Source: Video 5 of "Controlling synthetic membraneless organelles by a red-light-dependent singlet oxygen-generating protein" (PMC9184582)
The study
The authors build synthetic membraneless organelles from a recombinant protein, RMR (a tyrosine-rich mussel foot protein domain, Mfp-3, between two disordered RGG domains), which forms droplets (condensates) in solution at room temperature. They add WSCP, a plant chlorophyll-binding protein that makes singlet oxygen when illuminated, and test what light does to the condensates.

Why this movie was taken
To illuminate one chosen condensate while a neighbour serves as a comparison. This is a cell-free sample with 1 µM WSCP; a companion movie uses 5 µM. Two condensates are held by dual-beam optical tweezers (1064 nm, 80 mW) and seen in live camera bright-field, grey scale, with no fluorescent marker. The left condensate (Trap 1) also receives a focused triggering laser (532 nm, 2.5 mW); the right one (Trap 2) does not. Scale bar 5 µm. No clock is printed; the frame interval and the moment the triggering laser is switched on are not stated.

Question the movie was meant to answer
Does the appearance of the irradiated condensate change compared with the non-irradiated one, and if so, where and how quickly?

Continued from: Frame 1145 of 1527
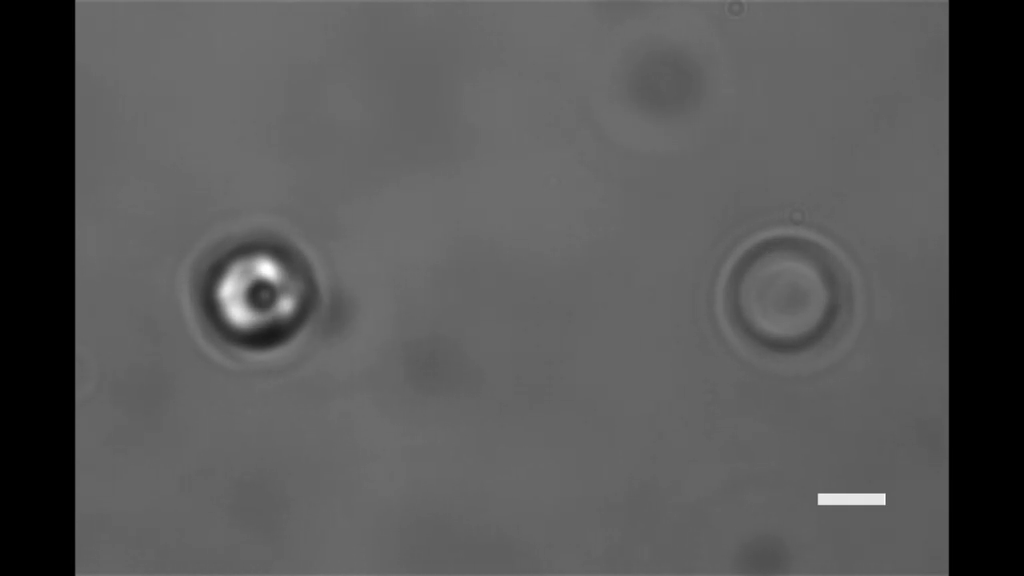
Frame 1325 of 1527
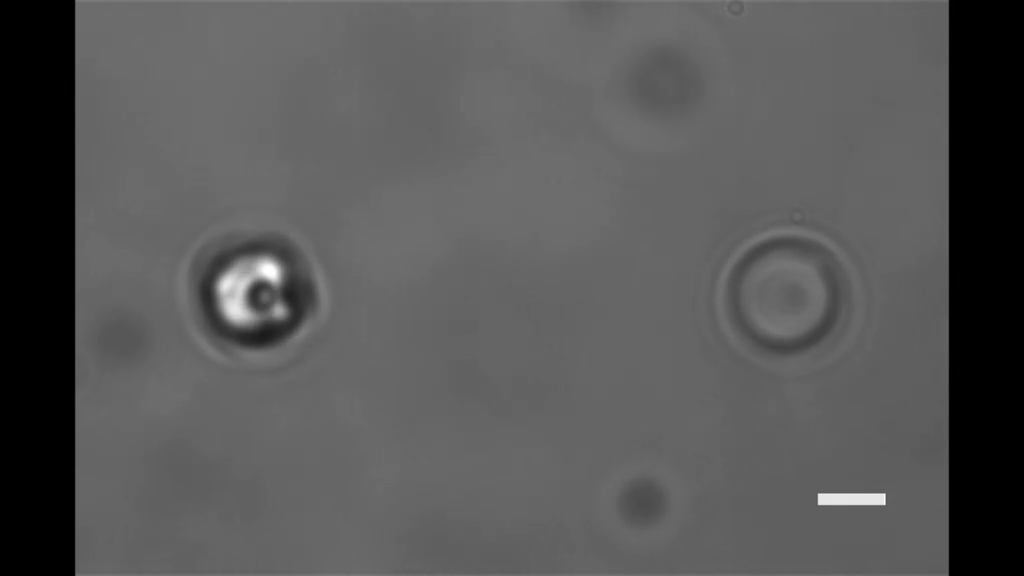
The Trap 1 condensate takes on two more bodies, probably RMR droplets, on the side facing Trap 2, and they add to its lopsidedness instead of blending into an even liquid. The body already at the rim loses its separate shadow by frame 1175, as the annulus opens wider there. Its more distant neighbour then closes in, touches the rim by frame 1295, and by frame 1325 is a dark patch between rim and core. The rest of the pattern holds almost unchanged in form and orientation, so these changes follow arrivals, not a visible spontaneous light response. Bodies kept distinct in this way could be stacked, or could be meeting protein too stiff to absorb them.

The distant neighbour started about 13 µm from the trap centre, probably beyond direct optical pulling. The droplet near the bottom also comes roughly 9 µm closer to Trap 1 between frames 1195 and 1325, and another comes into view on the outer side without a steady approach. Local heating could drive inward flow, but diffusion or weak sample flow could also deliver these droplets. The Trap 2 condensate is essentially unchanged.

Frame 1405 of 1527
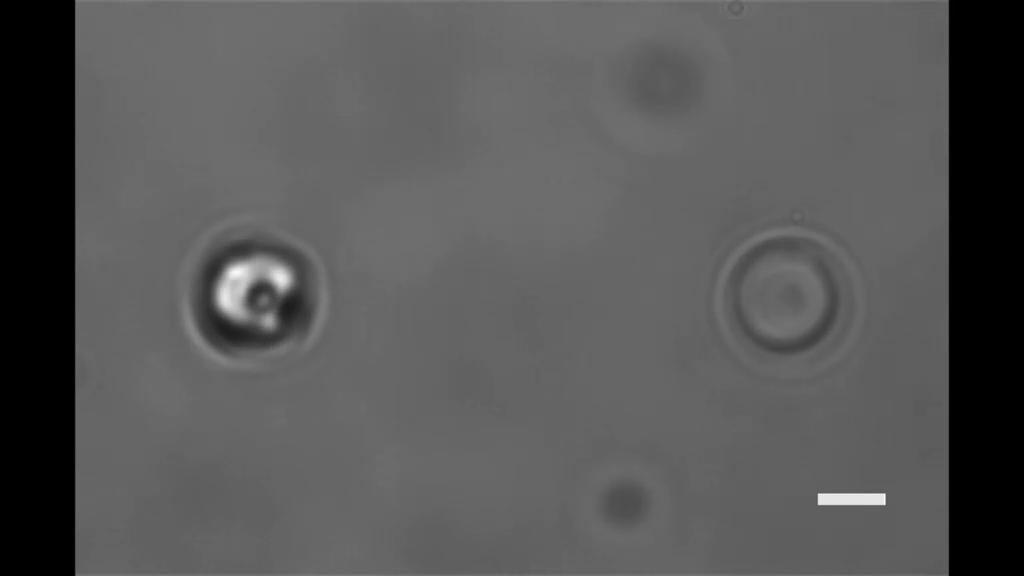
The Trap 1 condensate takes in yet another body, probably an RMR droplet, this time from its outer side, while its whole pattern begins to turn. The droplet hovers until about frame 1352, moves quickly inward by 1365, slows as it reaches the rim, and still overlaps it as a separate blurred shadow at 1392. By 1405 that shadow is gone, the rim is thicker and darker on the lower outer side, and the annulus is shorter.

The pattern has already turned about 10° clockwise before this contact and roughly 15° more by frame 1405, carrying the dark patch facing Trap 2 lower. The sectors keep their spacing, so the arrival adds to or speeds a turn of the whole assembly rather than starting a reshuffle of its parts. That fits bodies fixed to a stiff condensate, with or without crosslinking.

The droplet near the bottom wanders back and forth with a small net shift toward Trap 1, which favours diffusion followed by local capture over a steady inflow. The Trap 2 condensate is essentially unchanged.

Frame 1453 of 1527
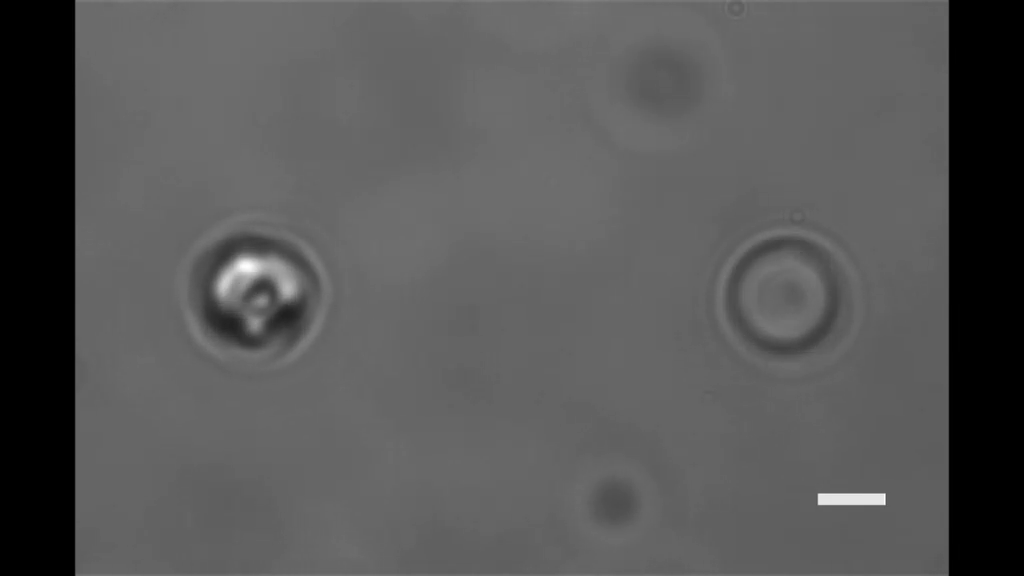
The Trap 1 condensate keeps turning clockwise after its last capture, this time with no new body visibly arriving. The annulus shrinks from a C to an arc on the side away from the dark patches, its brightest point moves round toward the middle of that arc, the dark patch facing Trap 2 slips lower, and the pale strip below the core shifts toward the outer side. All of these move by a similar angle, about 25° in total and in uneven steps, while the core stays at the centre of the turn. The older sectors of the annulus turn with the newly added patches, so the whole assembly is probably rotating as one rather than bodies sliding over a liquid.

The separate dark patches persist, which argues against rapid mixing and fits a stiffened condensate carrying attached bodies. A stack held together only by the beam could also turn this way, and the movie does not show what supplies the torque.

The Trap 2 condensate keeps its faint core, and its rim contrast rises and falls without a lasting trend.

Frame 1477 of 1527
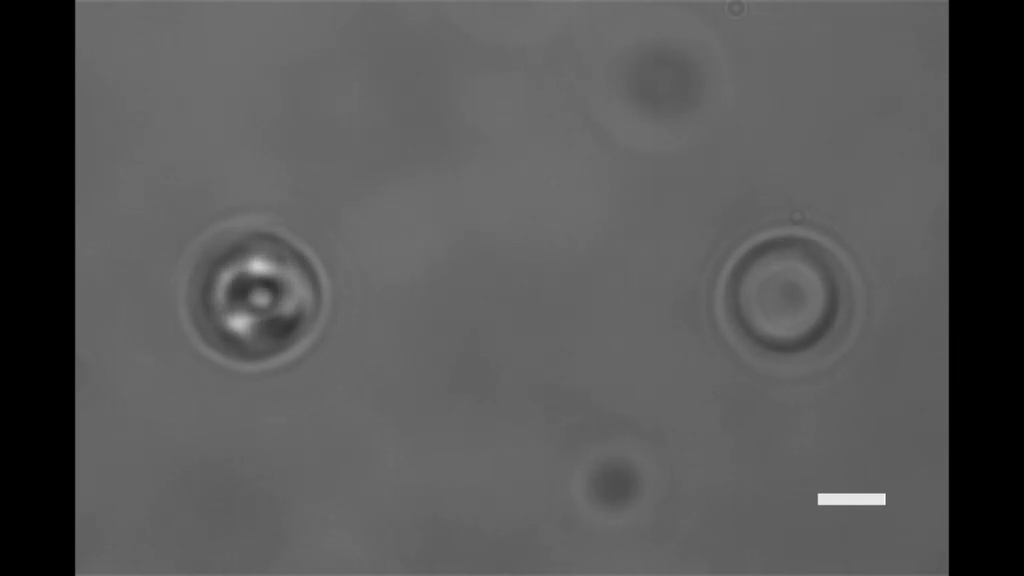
The bodies captured in Trap 1 keep rearranging together, and their optical contrast now weakens without any new body visibly arriving. The pale spot below the core moves toward the lower outer side as the brightest part of the annulus shifts in the same rotational sense, which supports continued turning or sliding around a nearly fixed core. The clearest steps come by frames 1465 and 1477, with little change between them. By frame 1477 the dark patch on the lower outer side has largely gone, the one facing Trap 2 is paler, the annulus is dimmer and patchy, and the core is a dark ring around a brighter centre.

Partial blending of captured RMR protein would soften these boundaries, but a tilt or height shift of the stack could do the same. Because one patch has faded, its earlier persistence is now weaker evidence against mixing. The outer size is about the same, so no major protein loss or swelling is evident. Slow light-driven restructuring or heating remains possible, but Trap 2's essentially unchanged appearance cannot isolate it, because Trap 2 holds no comparable stack.

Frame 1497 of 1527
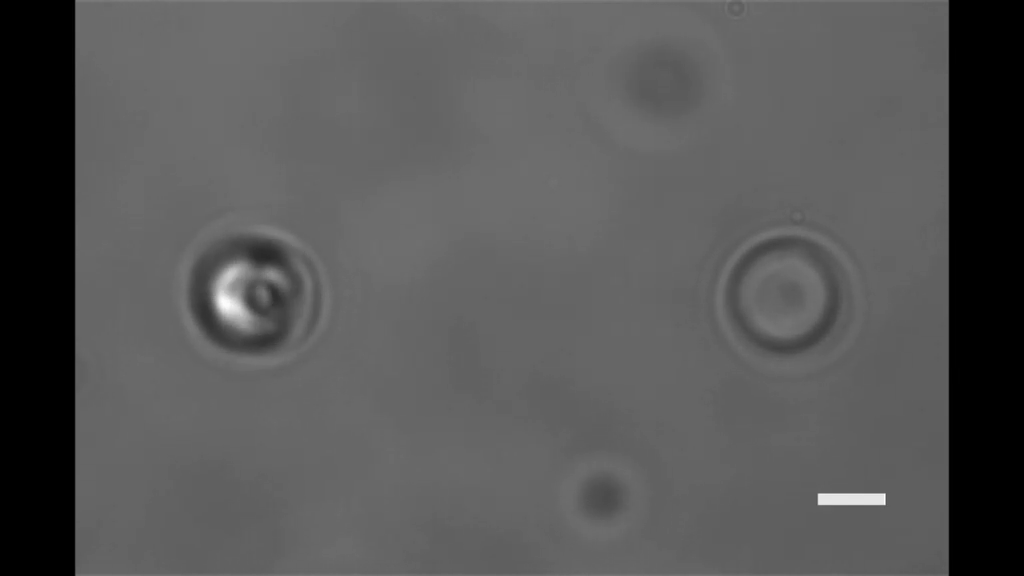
The assembly in Trap 1 turns clockwise faster and probably tips in the beam, with no new body visibly arriving. Between frames 1477 and 1497 the pattern turns by roughly 35°, with the largest single change near frame 1494. A thin second edge begins to separate from the rim facing Trap 2 by about frame 1489, a bright crescent grows on the outer side over the next few frames, and a thick dark rim follows by 1494. The core stays near the centre of the turn.

The two offset edges suggest at least two overlapping bodies that have not fully fused, although a tilted or internally restructured condensate could look similar. The return of strong contrast weakens my suggestion that the earlier fading was blending; tilt or height change fits better. Such a quick change looks mechanical rather than like gradual crosslinking, but crosslinked surfaces could keep the bodies apart and let them turn as a unit.

The Trap 2 condensate is unchanged apart from fluctuating rim contrast.

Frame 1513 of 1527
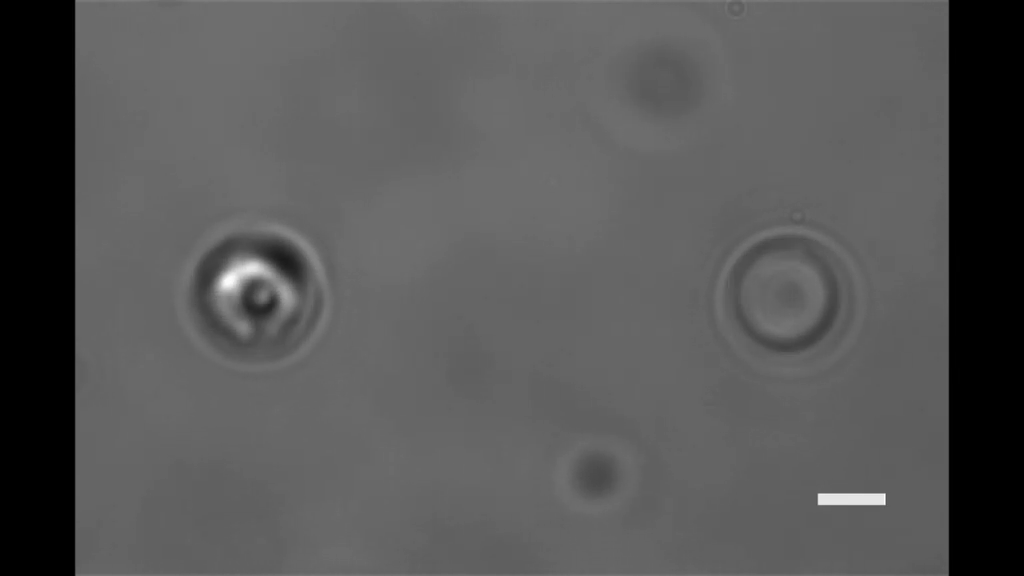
The Trap 1 assembly goes on turning clockwise around a nearly fixed core, with no new body visibly arriving. The bright crescent swings from the outer side toward the top, the darkest patch moves from the top toward the side facing Trap 2, and the thin second edge shifts lower. The pattern turns about 40° in this interval, most of it between frames 1500 and 1508, and then slows. The turn is therefore uneven but keeps one direction, and it is faster overall than soon after frame 1405.

A lopsided stack can scatter trapping light unevenly and feel a torque, which would probably explain a repeated direction better than random tumbling. The triggering laser could add to that push, or restructuring could alter the balance, but neither is shown. The lower rim thins and pales, so tilt also seems likely. Distinct edges persist and move together, so mixing remains incomplete.

The Trap 2 condensate keeps its faint core and fluctuating rim.

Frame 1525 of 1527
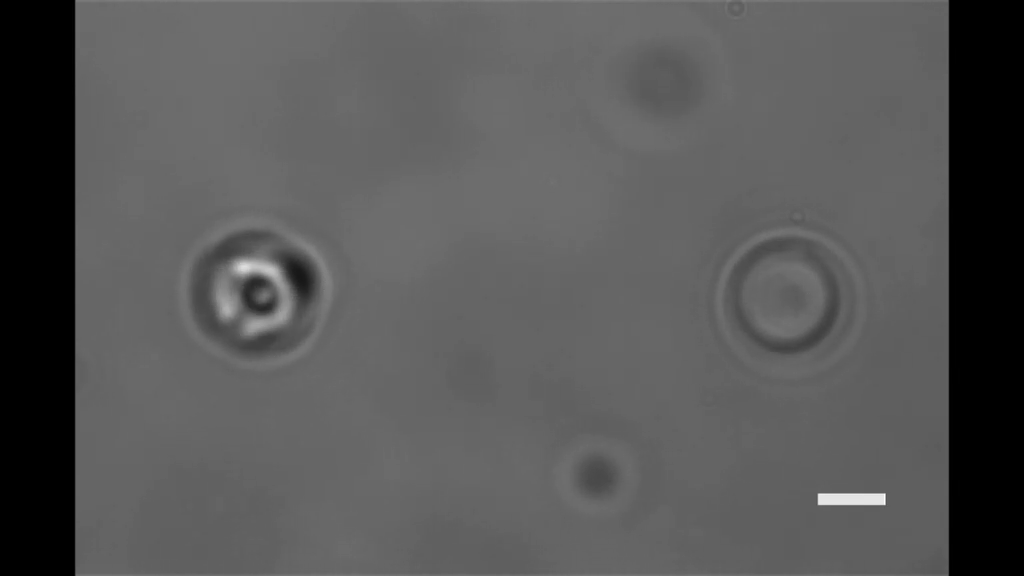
The Trap 1 assembly continues its clockwise turn around a fixed core, with no new body visibly arriving. The brightest part of the annulus moves toward the top, the darkest patch shifts further onto the side facing Trap 2, and the gap in the annulus swings from the bottom toward the lower outer side. It turns about 35° over the interval, already moving well before frame 1521 and by about 12° in the last few frames. Since frame 1405 the turn has reached nearly half a revolution. The thin second edge also fades and the bright crescent dims, so the stack is probably tilting too.

The outline now has a shallow dent and a shoulder beside the dark patch, as if one body protrudes past another. Surface tension should round off a fully merged liquid, so this favours incomplete fusion. Crosslinked, stiffened RMR could resist rounding, but unmerged droplets suffice.

The Trap 2 condensate is essentially unchanged. Trap 1 clearly differs from it. Captures account for much of the late lopsidedness, whereas the annulus sectors arose earlier with no visible arrival and remain the better candidate for a light effect.

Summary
RMR condensates are protein-dense droplets held together by weak contacts between disordered chains. The tweezers hold them because dense protein refracts light more than the surrounding solution. WSCP with bound chlorophyll makes singlet oxygen in light (PMC7708235), which could crosslink RMR's tyrosines, but no marker here reports that chemistry.

Both condensates began round and fairly even. Trap 1 drew in two small bodies, probably RMR droplets, by frames 31 and 91, and gained a lasting ring and core. With no further arrival visible until about frame 727, its annulus then broke into bright and dark sectors, which strengthened from about frame 120 to 430 and persisted. Trap 2 captured bodies by frames 421 and 597 and formed a similar ring and core each time, but relaxed: within about 45 frames after the first, and by about frame 850 after the second. Trap 1 took on five more bodies near frames 742, 1117, 1165, 1300 and 1400, becoming lopsided. Its whole pattern then turned clockwise at increasing speed, nearly half a revolution by frame 1525, when the outline was dented. Trap 2 stayed round, with a faint core.

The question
Yes, the irradiated condensate changes and its neighbour does not change in the same way. The clearest change that no capture explains is in the annulus: its fine structure rises about fourfold between frames 110 and 430, half of it by about frame 270, while Trap 2's interior stays smooth (compare frames 130, 289 and 418). The outer shape changes late. Speeds can be given only in frames.

In the companion movie with 5 µM WSCP, the irradiated condensate turns from smooth to lumpy between about frames 16 and 31 with no visible capture, and its neighbour stays smooth. This supports a light response, and stiffening fits both movies; the authors caption both as a liquid-to-solid transition. This movie alone does not prove the cause: the laser onset is unknown, heating is not excluded, stiffness is not measured, and only Trap 1 had already captured bodies when its sectors appeared. The ring and core themselves are not evidence of light chemistry, because Trap 2 made them too, off centre on the same side.

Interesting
1. Trap 1's sectors keep their spacing for hundreds of frames and turn together, while its core does not turn with them. This suggests that the sectors belong to a stiff body and the core mainly to the optics. Confidence is high for the pattern, moderate for stiffness. Test with FRAP and tweezers rheology, with and without 532 nm light or a singlet oxygen quencher.

2. Trap 2 relaxes after captures, whereas bodies captured by Trap 1 remain distinct. In simulations, strong contacts that build up faster than droplets fuse leave condensates irregular (PMC8924231). Trap 1 may have hardened in this way, or its bodies may simply be stacked apart. Confidence is high for the difference, low for its cause. Test with two-colour RMR and confocal sectioning.

3. Trap 1 took in about seven bodies and Trap 2 about two plus a tiny particle. One free droplet came about 13 µm closer to Trap 1 from frame 1195 to 1525. Heating could drive inflow, but chance supply, diffusion and weak sample flow remain plausible. Confidence is low. Test by swapping the irradiated trap, tracking inert beads and using WSCP without chlorophyll.

4. Trap 1's late turn keeps one direction and speeds up, which suggests optical torque on an uneven assembly. Confidence is high for turning, low for torque. Test by varying each laser's power.

